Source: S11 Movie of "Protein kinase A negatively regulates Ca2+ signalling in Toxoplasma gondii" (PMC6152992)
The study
The authors deplete PKAc1, a catalytic subunit of the cAMP-dependent kinase PKA, in Toxoplasma tachyzoites and film live parasites with cultured host cells to test what the kinase does around host cell invasion.

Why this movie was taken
These parasites carry a PKAc1 conditional knockdown, switched off with anhydrotetracycline (ATc), and also lack the gene for PLP-1, a perforin-like protein that parasites use to break membranes when leaving a host cell. A matching movie shows the same line without ATc. Parasites express GCaMP6 (green, brighter when cytosolic calcium rises) and mCherry (red, the reference for the ratio), overlaid on a transmitted light image of the host cells. Confocal, single panel, about 1.3 s per frame. The printed clock runs from about -118 to 481 s, with zero set by the authors. The length of the scale bar is not given.

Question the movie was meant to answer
Without PKAc1 and PLP-1, how does calcium in a tachyzoite behave over time as it interacts with a host cell, and where does the parasite go?

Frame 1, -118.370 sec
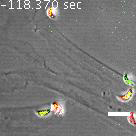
Toxoplasma tachyzoites, crescent-shaped obligate intracellular parasites, are lying among thin, spread host cells whose long edges and folds cross the field. In work on normal tachyzoites, cytosolic calcium released from internal stores activates calcium-dependent kinases, which drive microneme secretion and actin-myosin gliding. The parasite then pushes its apical end through a tight junction into a vacuole made from host membrane, and calcium has to settle so that it stops moving and begins to replicate. Egress reuses the same calcium programme, with secreted PLP-1 helping to break the vacuole and host membranes. Depleting PKAc1 asks whether cAMP signalling restrains calcium around invasion; deleting PLP-1 as well asks what a parasite does when it lacks its main membrane-breaking tool.

At this point, two minutes before the authors' zero, the six parasites are probably still extracellular: they are refractile, sharply outlined, and show no obvious vacuole. Their calcium states differ. GCaMP6 dominates over mCherry in one beside a host edge and is fairly strong in the slim crescent of the touching pair, whereas the rounder partner and one at the field margin are mCherry-dominated, suggesting lower calcium. Such variation fits free parasites whose calcium fluctuates independently, although focus and expression also affect a single overlay. One still cannot show gliding or penetration.

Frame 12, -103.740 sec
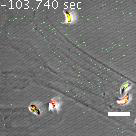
The tachyzoites are actively motile on the host surface, so their actin-myosin motor, which calcium signalling normally engages, is running before zero. The host folds stay in place while each parasite moves differently, which argues against drift. The one at the upper host margin advances slowly, then travels over half a body length in the last few seconds, consistent with gliding. Near the other end of that margin, the lower crescent turns end-on, upright and then crescent-like again almost on the spot, as in twirling or repeated reorientation. The touching pair separates, and the mCherry-dominated parasite leaves the field.

Calcium is not locked high at this stage. GCaMP6 drops against mCherry within seconds in the parasite beside the host edge, and more gradually in the slim crescent, suggesting a decline, although tilting through the focal plane also alters the overlay. The gliding parasite swings both ways, with no sustained rise. None shows the constriction or progressive entry expected of invasion.

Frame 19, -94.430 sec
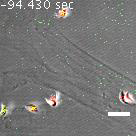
The parasites remain extracellular and motile, and their calcium still rises and falls independently. In the lower pair, the mCherry-dominated tachyzoite throws its refractile body into a new orientation almost every frame while barely changing place, as in twirling around an attached end. Its GCaMP6 signal stays weak, so vigorous movement here does not require a calcium level that looks high in this overlay. Its neighbour stays nearly fixed, tilts flatter, and gains GCaMP6 relative to mCherry within one or two frames, then largely holds it, suggesting a modest calcium rise.

The uppermost parasite does the reverse: it shifts slightly, reorients and loses GCaMP6 against mCherry over several seconds, again arguing against calcium locked high, though tilt could contribute. A GCaMP6-bright parasite enters the field beside the lower pair, probably by gliding. At the far margin the GCaMP6-rich crescent swings against its partner at about -97 s, and both lose most of their GCaMP6 within about 3 s. Two bodies then lie side by side, both mCherry-dominated, so the crescent stayed and probably cleared its calcium, although its swing through the focal plane could exaggerate the drop. No parasite shows constriction or entry.

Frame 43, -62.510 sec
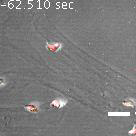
The uppermost tachyzoite switches from reorienting on the spot to sustained gliding, and it does so as its calcium appears to fall. Until about -84 s it tilts and turns with little net movement while GCaMP6 is strong against mCherry. By -78 s mCherry dominates, and over the next 16 s the parasite travels nearly two body lengths, past the upper host edge and over the thin host cell. The host edge barely moves, so flow or stage drift is unlikely. Motor activity therefore does not need a visibly high calcium level here; an earlier rise may have engaged it, or small signals may suffice.

Its lower neighbours stay put, the twirler mCherry-dominated. The slim one also loses GCaMP6, but mostly in a step near -92 s, when the speckle in the GCaMP6 channel also vanishes from empty parts of the field. That loss is probably largely a change in imaging, not calcium clearance. The uppermost parasite recovers a strong GCaMP6 signal after that step, at about -89 s, and only then loses it, so its fall is more likely real: without PKAc1, calcium in an extracellular parasite can still come down. At the far margin, one of the two parasites lying together leaves. The glider keeps its full outline, with no constriction, so it is probably on the host surface rather than entering.

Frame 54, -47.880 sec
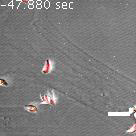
The gliding tachyzoite keeps moving with calcium that looks low, but more slowly and along a bend. It covers a little over one body length in about 15 s, and its long axis swings from lying across its path to nearly along it. mCherry dominates throughout. This curved track suits the circular gliding known for tachyzoites, although only part of an arc is visible. Its full outline persists, with no constriction or entry.

The twirling parasite becomes more vigorous and shifts slightly toward its slim neighbour, so its attachment probably slips or re-forms. Its comb-like outline at the end arises because the body moves faster than one scan. It too shows no clear calcium rise. The slim neighbour remains still with a mixed signal, so a stationary parasite has at least as much GCaMP6 relative to mCherry as the two moving ones.

At one margin, a partly visible parasite looks GCaMP6-rich for a few seconds, then less so, possibly a brief calcium rise. Sustained high calcium is still absent.

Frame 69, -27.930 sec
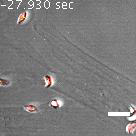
The central glider stops, appears to have a brief calcium pulse, then sets off again. It makes almost no headway until about -35 s. GCaMP6 rises against mCherry near -39 s as it shortens and reorients, then fades within about 10 s as it travels most of a body length toward the lower host edge. In other work, tachyzoite calcium spikes often precede motility bouts, and this order fits that; the tilt could exaggerate the rise. The quick return shows that calcium can still be cleared without PKAc1 in this extracellular parasite.

A second tachyzoite glides steadily into the field along its long axis, mCherry-dominated at first, gaining GCaMP6 only in the last few seconds. The partly visible parasite by the host edge goes from GCaMP6-rich to mCherry-dominated, and the slim stationary one also loses GCaMP6. The twirler keeps pivoting with weak GCaMP6. These unsynchronised changes point to parasite-by-parasite control; none is visibly entering a host cell.

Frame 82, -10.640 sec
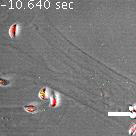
The central tachyzoite glides about one more body length to the lower host edge and ends close beside the twirling parasite, where its calcium appears to rise again. mCherry dominates for most of this slow advance; GCaMP6 begins to show around -13 s and is clearly stronger at -10.6 s, as the parasite barely advances. This resembles its earlier pulse near -39 s, so it is probably repeated calcium release from internal stores, although the parasite has also rolled and shortened. Whether calcium stays up or clears as before cannot yet be told.

The uppermost parasite travels roughly a body length along a bend. Its GCaMP6 signal fluctuates until about -20 s, then mCherry dominates through the fastest stretch, again separating movement from visibly high calcium. The twirler keeps reorienting around one place without a clear GCaMP6 gain, while the slim neighbour stays put. No tachyzoite shows a constriction, so the host-edge contact is not yet evidence of invasion.

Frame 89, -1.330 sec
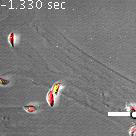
One of the two touching tachyzoites reaches the lower host edge, and its calcium appears to surge there. The rise seen at -10.6 s fades first: the glider is mCherry-dominated again within a few seconds as it swings against the twirler, so that pulse was brief. By -4 s the pair has slid into a staggered arrangement, one parasite lying across the host edge. GCaMP6 then jumps against mCherry in this parasite within one frame, at -2.7 s, and persists at -1.3 s, while its partner stays mCherry-dominated. The leading parasite is probably the former twirler, but their close contact makes identity uncertain.

The rise follows arrival at the edge, so contact may have triggered store release, although spontaneous spiking like the earlier pulses could explain it. The parasite looks slim, but no clear constriction shows entry, and whether calcium will clear is unknown. Elsewhere, the uppermost parasite glides about half a body length with low-looking calcium.

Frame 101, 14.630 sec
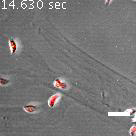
The tachyzoite at the lower host edge is probably invading, and its calcium falls as its front goes in. GCaMP6 stays high until about 4 s, with a GCaMP6-to-mCherry ratio near 0.6, while the slim body shortens into a rounded form. At about 5 s a narrow, less refractile front appears over the host cell ahead of the bright rear, and the ratio halves in the same frame. By 7–12 s a waist divides the body, and the front part grows while the rear bulb shrinks. That fits squeezing through a tight junction. Tilting could mimic some of this, but not easily the persistent waist.

mCherry dominates from about 8 s, and by 13 s the ratio is near 0.1 or below, so the surge that preceded entry is almost fully cleared without PKAc1. Whether calcium stays low inside remains open. The touching partner stays outside, mCherry-dominated, and separates and bends. The uppermost parasite glides slowly, with only flickering GCaMP6.

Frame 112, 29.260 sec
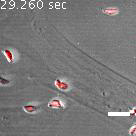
The tachyzoite at the lower host edge seems to be still entering, but slowly. Its waist persists, with a slightly larger front portion and a smaller rear bulb by 29 s, while the body advances only a little. That suggests continued passage through the junction, although the bright outline remains and entry is not clearly complete. After slowing, a parasite must finish entry and seal its vacuole, so a pause at this stage is also possible.

Its calcium stays low throughout: the GCaMP6-to-mCherry ratio averages about 0.05, roughly a tenth of the pre-entry surge, and the patches seen near 24 s are no larger than frame-to-frame noise. Clearance of the entry-related calcium therefore does not need PKAc1 in this parasite, unless enough kinase remains after knockdown.

The outside partner rotates onto its side between about 17 and 20 s, then stays put, with low-looking calcium. Beyond the upper host edge, a newcomer moves into the field and pivots, mCherry-dominated. The uppermost glider travels over half a body length after its GCaMP6 flicker fades, so motility still continues without visibly high calcium.

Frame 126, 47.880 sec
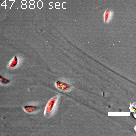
The tachyzoite at the lower host edge has probably finished entering, and its calcium climbs again. Its waist fades between about 32 and 39 s, as the front and rear portions merge into one smooth oval that then stays put, as expected once the rear has passed through the junction. Entry would then have taken roughly 30 s, slower than the roughly 10 s of an invader of the same line without ATc in the matching movie. Its refractile border is dimmer than before entry but has not gone, so a sealed vacuole is not proven.

From about 32 s its GCaMP6-to-mCherry ratio rises from about 0.05 to about 0.15 and holds that average to 48 s, around a quarter of the pre-entry surge. Its total mCherry hardly changes, so this is probably a modest calcium rise rather than loss of the reference. It could be incomplete calcium restraint without PKAc1, although the rounding body and focus could contribute.

The outside partner stands end-on by about 39 s, then lies down between 45 and 48 s with one end toward the host edge, mostly mCherry-dominated. The uppermost parasite swings from lying flat to nearly perpendicular with little travel, and the newcomer keeps pivoting; neither shows a calcium rise.

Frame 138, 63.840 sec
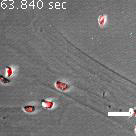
The tachyzoite that probably entered at the lower host edge has gone quiet in movement but not in calcium: it stays put as a smooth oval while its modest calcium elevation persists. Its GCaMP6-to-mCherry ratio averages about 0.16, strongest near 50 s and around 0.13 by 64 s. Single frames look GCaMP6-rich or mCherry-dominated, but those differences are within frame-to-frame noise and do not show separate pulses. About a minute after the pre-entry surge, calcium is far below that surge yet not back to the low level it had during entry. Stopping fits a parasite that has finished entry, since PKAc1 is known to suppress motility after invasion (PMC8809380); here the parasite stops although PKAc1 is depleted, so other brakes or residual kinase may act.

Its former partner remains outside and active. It leaves the host edge, repeatedly reorients beside the stationary slim parasite, and from about 58 s seems to pivot on one end, mCherry-dominated throughout. The slim one resembles the entered parasite, still and with little bright halo, so it might also be intracellular, but its entry was not seen.

The parasite near the field margin glides slowly, about one body length, to a motionless neighbour, and the newcomer beyond the upper host edge keeps pivoting; neither shows a clear calcium rise.

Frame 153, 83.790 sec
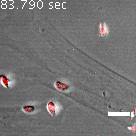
The tachyzoite that probably entered stays still, and its modest calcium elevation neither grows nor clears. Its GCaMP6-to-mCherry ratio averages about 0.14 across the interval; the patches of GCaMP6 near 70–77 s and the mCherry-dominated look at 81–84 s lie within frame-to-frame variation. The still, slim parasite nearby averages close to zero, so the elevation is not shared by every stationary parasite. About 80 s after the pre-entry surge, calcium without PKAc1 is about a quarter of the surge level, and this is not enough to restart the motor.

The former partner keeps rocking around one end until about 81 s, then swings through a large angle and shifts slightly, as if its attachment slipped. Beyond the upper host edge, the newcomer switches from pivoting to travelling more than half a body length toward that edge, and its comb-like outline at 84 s suggests rapid movement during the scan. Both remain mCherry-dominated. The parasite near the margin tumbles over its motionless neighbour without visibly entering a cell.

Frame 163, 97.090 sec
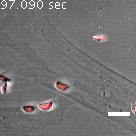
The tachyzoite that probably entered stays in place at the host edge with its calcium still modestly raised. The GCaMP6-to-mCherry ratio averages about 0.13, unchanged from before; brief patches at 86–90 s and the mCherry-dominated frames after 93 s do not stand out from noise, so no separate pulse can be claimed. A small, continuing leak or release from stores, balanced by clearance, would probably hold such a level. It is not enough to restart the motor.

Its former partner flattens into a full crescent by 86 s, then sweeps one end through roughly a quarter turn until it nearly touches the slim parasite. The other end barely moves, supporting a pivot on an attached pole. Beyond the upper host edge, the newcomer also turns about a quarter turn while advancing roughly half a body length. Both stay mCherry-dominated, without visible entry.

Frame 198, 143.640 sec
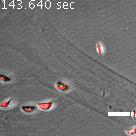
The tachyzoite that probably entered stays in place, and its calcium remains modestly raised more than two minutes after the pre-entry surge, with a small upswing at the end. Its GCaMP6-to-mCherry ratio averages about 0.15, with no clear separate pulses until about 140 s, when it rises to about 0.25 and stays there to 144 s. At 144 s GCaMP6 looks confined to one end. Free calcium should spread through so small a cell quickly, so that patch may partly reflect focus, body tilt or image compression rather than a truly local rise. The upswing is under half the pre-entry surge and does not restart the motor. The former partner, still on the surface, shows a ratio near zero over the same period, so the elevation is not common to the field.

That partner has stopped pivoting and lies as a still, mCherry-dominated crescent, one tip now against the slim parasite. Being stationary therefore does not by itself indicate that a parasite is inside a cell. By contrast, the parasite near the margin leaves its motionless neighbour and glides more than a body length, while the newcomer keeps turning and makes little headway. Neither shows a clear calcium rise or entry.

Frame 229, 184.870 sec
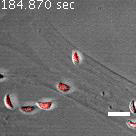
The tachyzoite that probably entered does not quieten: its calcium stays modestly raised while it holds its place at the host edge. The small upswing at 140–148 s subsides, but the GCaMP6-to-mCherry ratio still averages about 0.16 from 157 to 185 s, the same as in the previous two minutes. About three minutes after the pre-entry surge, calcium without PKAc1 is therefore well below the surge but has not returned to the low level reached during entry. The parasite shows no sign of restarting its motor or leaving.

The newcomer meanwhile reaches and crosses the upper host edge, travelling well over one and a half body lengths in 41 s. It flips repeatedly between lying across its path and standing upright, so it probably advances by alternating twirls and short slips of its attached end rather than by smooth gliding. mCherry dominates, and its outline stays full and bright, so it has moved onto the host surface without visible entry.

The former partner, quiet until then, abruptly thrashes at about 173 s, tilts for a few seconds and settles back into its crescent by about 179 s, still mCherry-dominated. It is therefore attached but not switched off. The marginal parasite near the slim one keeps swinging around, while the slim parasite stays still.

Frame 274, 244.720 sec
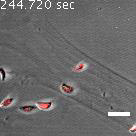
The tachyzoite that probably entered keeps its calcium modestly raised: the GCaMP6-to-mCherry ratio averages about 0.15 to 200 s and 0.17–0.18 from 200 to 245 s, about a quarter to a third of the pre-entry level. Single frames look brighter or weaker, but they do not form pulses that rise and clear. Four minutes after the surge, calcium without PKAc1 is neither locked at the surge level nor settled, and its former partner on the surface still shows a ratio near zero.

The parasite also creeps about a quarter of a body length along the host edge while the slim parasite and former partner stay put. The shift is gradual, so it looks more like slow carriage by a remodelling host cell than a restarted motor, though weak motility is possible. It has not left.

The newcomer twirls and slips, including a brief step backward, gaining just under a body length toward it. It stays mCherry-dominated, with no persistent constriction to show entry.

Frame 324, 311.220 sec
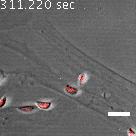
The tachyzoite that probably entered shows its first real easing of calcium in several minutes: from about 250 s its GCaMP6-to-mCherry ratio steps down to about 0.1 and stays there to 311 s. Frames at 278–300 s that look GCaMP6-rich do not raise the average, so they are probably noise or image compression rather than a calcium episode, and the patches filling only part of the cell are doubtful for the same reason. Five minutes after the pre-entry surge, calcium without PKAc1 is about a sixth of the surge level, yet still above the near-zero ratio of the former partner. Sensor bleaching could contribute to the slow decline.

The parasite creeps another third of a body length along the host edge, steadily rather than in step with GCaMP6. Nearby host features hardly move, so weak parasite motility is now a stronger alternative to host carriage.

The newcomer, mCherry-dominated, keeps reorienting, steps closer between about 278 and 289 s, and ends with one tip almost touching it, without visible entry. The former partner and slim parasite stay still.

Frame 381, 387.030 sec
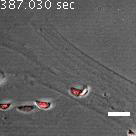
The tachyzoite that probably entered reaches its quietest calcium level since it entered. Its GCaMP6-to-mCherry ratio averages about 0.08 from 323 to 387 s and drops to about 0.05 between 342 and 372 s, continuing the easing that began near 250 s; the faint GCaMP6-like fringe lies beyond the cell edge, so it is probably an imaging halo. The newcomer lies against it for much of this time and adds its own mCherry, so part of the fall may come from that overlap. Still, more than six minutes after the pre-entry surge, calcium can approach a low-looking level without PKAc1. The parasite again creeps a little over a third of a body length along the host edge, toward the newcomer's side, so it is not simply being pushed away.

The newcomer keeps twirling, now at its neighbour's surface. It points one tip at it by 323 s, lies across it at 336 s, stands nearly end-on at 362 s, then swings to its far end and lies tight against it by 387 s. Its mCherry is then largely lost beneath a bright refractile outline, which tilt explains better than entry. The former partner stays still.

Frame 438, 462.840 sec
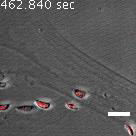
The tachyzoite that probably entered has one modest calcium rise late in the movie. Its GCaMP6-to-mCherry ratio stays low, about 0.07, from 395 to about 414 s, averages about 0.16 from 415 to 432 s, then falls back to about 0.08 by 463 s. The frames between are scattered, so this is at most a weak, temporary release, about a quarter of the pre-entry surge; single patchy frames such as the one at 400 s cannot be counted as separate flickers. The newcomer's tip touches it around the start of the rise, but had been touching it for a minute and a half without one, so contact is not an obvious trigger. The parasite creeps about a quarter of a body length along the host edge and does not leave. In other work PLP-1 is needed to permeabilise the vacuole for exit (PMC9113570), so staying put would suit a parasite lacking it, but this movie alone cannot show that as the cause.

The newcomer swings around its neighbour, crosses the lower host edge, then separates and reorients until it lies roughly parallel to that edge, mCherry-dominated throughout. It has moved on without entering. The former partner and slim parasite remain still.

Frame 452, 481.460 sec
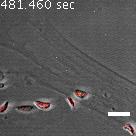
The tachyzoite that probably entered ends the movie with its calcium low on average but perhaps edging up. The GCaMP6-to-mCherry ratio is scattered around 0.05–0.1 until about 476 s and climbs over the last four frames to about 0.2 at 481 s, again far from a surge, while the parasite hardly moves. Eight minutes after the pre-entry surge, calcium without PKAc1 is not locked high, but it is less steady than in the matching movie without ATc, where an invader's GCaMP6 falls to baseline within about 20 s of the start of entry and stays close to it. One parasite in each movie cannot credit that difference to PKAc1.

It has not visibly left. Its refractile halo is weaker than before it entered and only about three quarters as bright as the surface partner's, which supports entry. The ATc-free invader lost its halo almost completely, however, and this parasite crept, so incomplete entry or an unseen exit remains possible.

The newcomer rocks repeatedly, flattening near 475 s, then swings steep with one tip at the lower host edge. It stays mCherry-dominated, without constriction, so active motility continues without visibly high calcium or entry. The former partner and slim parasite stay put.

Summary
Toxoplasma tachyzoites use pulses of cytosolic calcium to trigger microneme secretion and engage the motor for gliding and entry. In normal parasites, calcium then settles inside the host cell. From -118 s, the parasites were probably on the host surface, gliding, twirling or lying still while GCaMP6 rose and fell differently in each; a drop shared by several near -92 s is at least partly a change in imaging. The central parasite appeared to pulse near -39 and -11 s, clearing within about 10 s.

At -2.7 s, GCaMP6 jumped against mCherry in a parasite touching the lower host edge. The ratio stayed near 0.6 until 4 s, halved by 5 s as a narrow front appeared, and was near 0.05 from about 16 to 31 s. The waist suggesting a tight junction faded at 32–39 s, so entry was probable but not proven. From 32 s the ratio rose again to about 0.15 and held there until about 250 s, then eased to 0.05–0.1, with one weak rise at 415–432 s. The parasite crept along the host edge but did not visibly leave. Another twirled across the upper edge by 185 s without visible entry, and the host edges remained recognisable throughout.

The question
Partly. Without PKAc1 and PLP-1, one tachyzoite's calcium surged at host contact (-2.7 to 4 s), was almost cleared as it probably entered, then returned to about a quarter of the surge for some three and a half minutes before easing. It was neither locked high nor fully settled; its former partner, on the surface, stayed near zero from 100 s. The parasite stayed associated with the same host cell to 481 s.

In the matching movie without ATc, an invader's GCaMP6 fell to baseline within about 20 s and stayed close to it; in the ATc-treated line that keeps PLP-1, an invader stayed GCaMP6-rich for about three minutes. The renewed elevation here lies between them, but with one invader per movie and different display scaling this is suggestive only. Its halo dimmed after entry yet did not vanish, unlike the ATc-free invader's, so incomplete entry or an unseen exit remains possible. In other work PKAc1 loss causes premature exit and PLP-1 helps open the vacuole (PMC9113570), so staying put fits PLP-1 loss but is not proof of it.

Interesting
First, parasites glided and twirled while mCherry dominated, notably the central glider at -59 to -48 s. Small calcium signals may suffice, or an earlier pulse may keep the motor engaged. I am fairly sure of the movement, less so of the calcium level. Calibrated ratios aligned to tracks, with calcium chelation, would test this.

Second, the surge began within one frame after arrival at the host edge. Contact may trigger store release, but one event amid spontaneous pulses gives low confidence. Many contacts on host cells and inert surfaces could be compared.

Third, the probable invader moved a little over one body length between 48 and 481 s, while the slim parasite and former partner shifted only slightly, the other way. This could be residual motility or host-cell carriage; the ATc-free invader also shifted, by roughly half a body length, so creep need not reflect PKAc1 loss. An actin inhibitor acting only on parasites, labelled host membranes and inside/outside SAG1 staining could separate these and settle entry.

